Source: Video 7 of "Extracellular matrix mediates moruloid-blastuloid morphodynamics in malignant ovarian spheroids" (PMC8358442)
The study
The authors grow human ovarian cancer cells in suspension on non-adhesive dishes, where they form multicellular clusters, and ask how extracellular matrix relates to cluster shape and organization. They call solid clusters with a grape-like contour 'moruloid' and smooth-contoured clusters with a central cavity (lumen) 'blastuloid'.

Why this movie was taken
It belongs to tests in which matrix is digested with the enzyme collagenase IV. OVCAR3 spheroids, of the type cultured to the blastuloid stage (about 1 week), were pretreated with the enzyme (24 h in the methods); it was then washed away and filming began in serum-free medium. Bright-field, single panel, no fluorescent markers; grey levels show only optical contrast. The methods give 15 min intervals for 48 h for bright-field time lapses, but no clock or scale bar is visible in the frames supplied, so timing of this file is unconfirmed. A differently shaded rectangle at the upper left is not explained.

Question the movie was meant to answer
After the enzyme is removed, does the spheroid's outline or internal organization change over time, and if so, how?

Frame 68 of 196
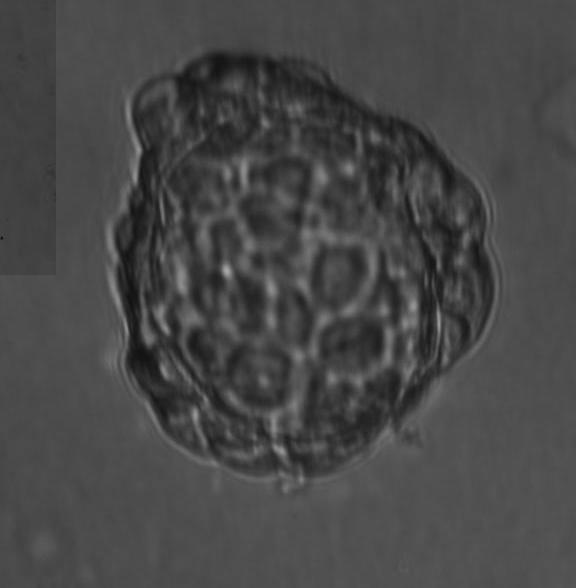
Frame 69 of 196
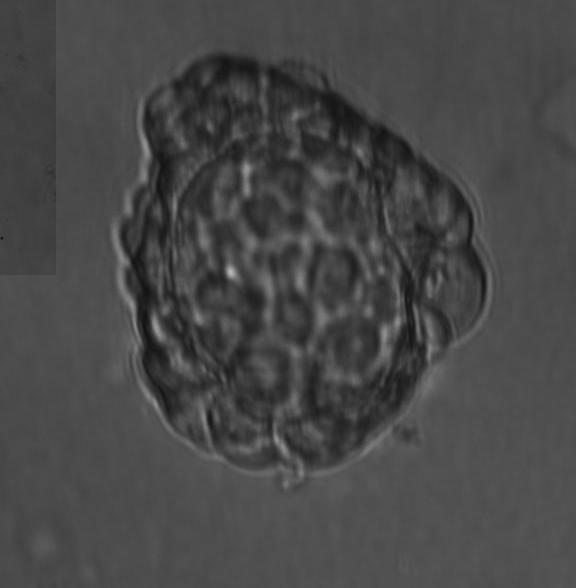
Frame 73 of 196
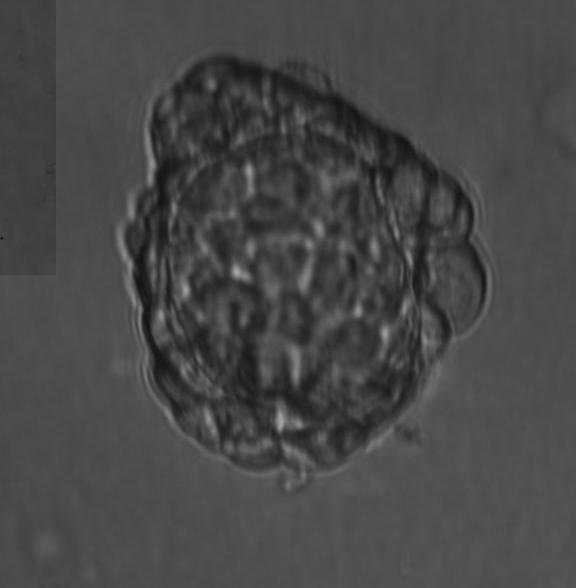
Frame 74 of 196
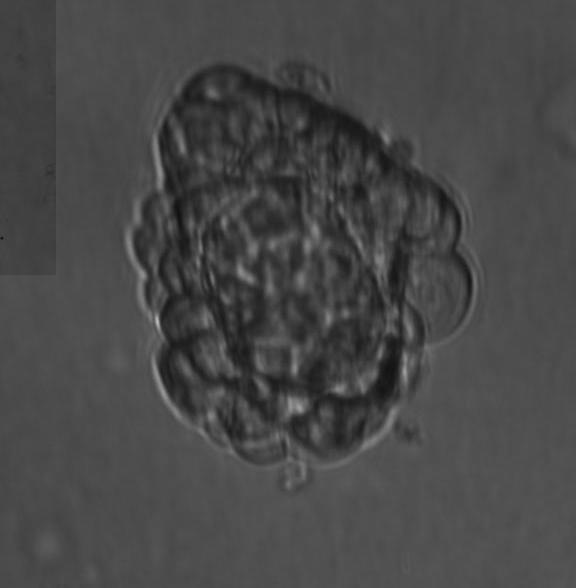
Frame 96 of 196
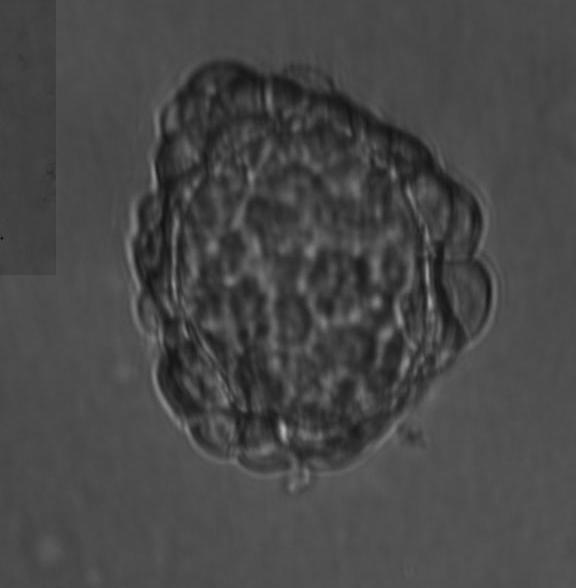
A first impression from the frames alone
Deflations come in trains: further losses follow from an already smaller, slacker lumen. Seen and measured in the notes: the loss at 67-69 is followed by a deeper drop at 74. The loss at 167-168 is followed by drops at 172, 173 and up to 176, the last nearly closing the lumen. The drop at 103 and the small dip at 160 do not cascade. Inference: a purely stress-triggered burst should become less likely once pressure falls. Trains therefore suggest either a junction left vulnerable after a leak or active contraction of the wall that continues after release.

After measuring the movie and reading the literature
Tumour cell balls sometimes deflate in steps
In this film a hollow ball of ovarian cancer cells twice shrank in steps a few frames apart without refilling in between, but across nine balls from four films such close steps were no commoner than chance, and elsewhere balls often refilled between them.

Two tests came out against a general rule, so they come first. Over nine spheroids in four movies, drops follow each other within seven frames no more often than chance (8 of 30 gaps, 6.4 expected, p = 0.28), and early shrinking after a drop does not predict the next one (p = 0.98). Tests of cause, such as lumenal dye or myosin inhibition, cannot be run on these files.

What is seen is nevertheless real. The spheroid in this movie fills slowly and empties abruptly, and it twice emptied in steps: 12.4% of outline area over frames 66-69 and 10.5% over 73-75; then 12.0% over 166-168 and 17.2% over 170-174, almost losing its lumen. Noise is about 0.25%. Debris beside it stays sharp and fixed while cells pull away, so focus or stage jumps are unlikely. Frames 194-196 merely repeat the opening of the film.

The first reader needs correcting. In train 1 the second step ends lower but removes less area than the first, and the shell is smaller without looking slack. The dip at 160 came only seven frames before the second train.

In the pauses of 2 of 2 trains the spheroid kept shrinking (-0.46 and -1.1% per frame); after 2 of 2 isolated losses it refilled. For this spheroid I favour a first opening that does not fully reseal, at about 40%; continuing contraction or chance remain live. A patch brightens at the lower wall before frame 74, but retraction is broad and its pattern does not repeat, so no leak site is shown.

Elsewhere, close drops occur in 4 of 8 spheroids. In other OVCAR3 spheroids 3 of 5 followed-up drops showed early shrinking, against 3 of 14 not followed up (p = 0.095; 0.028 with this movie, post hoc). V6 spheroid g refilled slightly between its two drops, and G1M2 refilled in 5 of 5 cases. Clustering in OVCAR3 is suggestive but window-dependent, weakens without this movie (p = 0.06-0.21), and is absent in untreated OVCAR3 and G1M2.

The source paper reports fluctuating lumens in Fig 2H but presents this experiment, Fig 4H, only as restoration. PMC12590526 already shows collapse, dye loss and recovery in the same cells. What is left as new is a description of two stepwise deflations without refilling in one spheroid, of modest interest.

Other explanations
1. Chance spacing of independent drops, about 30%. All spheroids: 8 of 30 gaps of 7 frames or less, 6.4 expected, p = 0.28. OVCAR3 alone: p = 0.010, 0.053, 0.023 at windows 5, 7, 10; without the discovery movie 0.08, 0.21, 0.06; untreated OVCAR3 0.47, 0.65, 0.43; G1M2 0.58, 0.88, 0.84; V6 0.06, 0.14, 0.048; this movie alone 0.04, 0.09, 0.19. Windows were not corrected for multiple tests. 
2. Active wall contraction continuing after release, about 25%. For: cells round up, the wall thickens, the outline retracts all round. Against: passive emptying would do the same. Blebbistatin, ROCK inhibition and myosin imaging, the tests it needs, cannot be run on these files. 
3. Tilt, refocus, stage jump or splice, under 5%: fixed sharp debris and continuous cell patterns argue against; the splice is confined to 194-196. No 3D data exist. 
4. Collagenase-weakened wall making trains commoner. V6 (enzyme present) 2 of 2 spheroids, untreated V4 1 of 4: too few to test, and V6 spheroids are losing their lumens for good.

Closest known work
Nearest: PMC12590526 (passages opened), same OVCAR3 blastuloids: partial-to-complete collapse then progressive recovery, loss of lumenal fluorescein on collapse, junction and cell-shape change, contraction named as one possible cause. It already covers sharp collapse, slow refill and fluid loss. Left as new: only the description of stepwise deflation with no refilling in the pause, 2 of 2 trains in one spheroid; not seen in the passages read. 
PMC11247853 (passages opened): human blastocysts collapse 1, 2, 3 or at least 4 times; uninterrupted successive collapse is counted as one. Same: repeated collapse of a fluid-filled epithelium. Differs: embryos; no clustering analysis seen. 
PMC8664257 and PMC11925399 (search abstracts only): Hydra inflation-deflation and recurrent rupture. 
PMC8358442 (opened): source paper.

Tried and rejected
Clustering over all nine spheroids: not significant. Clustering in untreated OVCAR3 and G1M2: none. Early slope as predictor over all spheroids: p = 0.98. Fixed leak site by outline displacement, difference maps and local contrast: not established. First crop boxes for the other movies were misplaced and discarded; a second run returned nothing. Some V4 traces jump when neighbours merge, so events needed both an area drop and an image-change spike; V5 e is clipped and slow multi-frame losses are missed, which makes its slopes unreliable. The drop threshold was lower for the main movie (1.3%) than for the others (2.5%), because its noise is lower. Needed but impossible here: faster imaging, 3D imaging, lumenal dye, myosin imaging or inhibition.

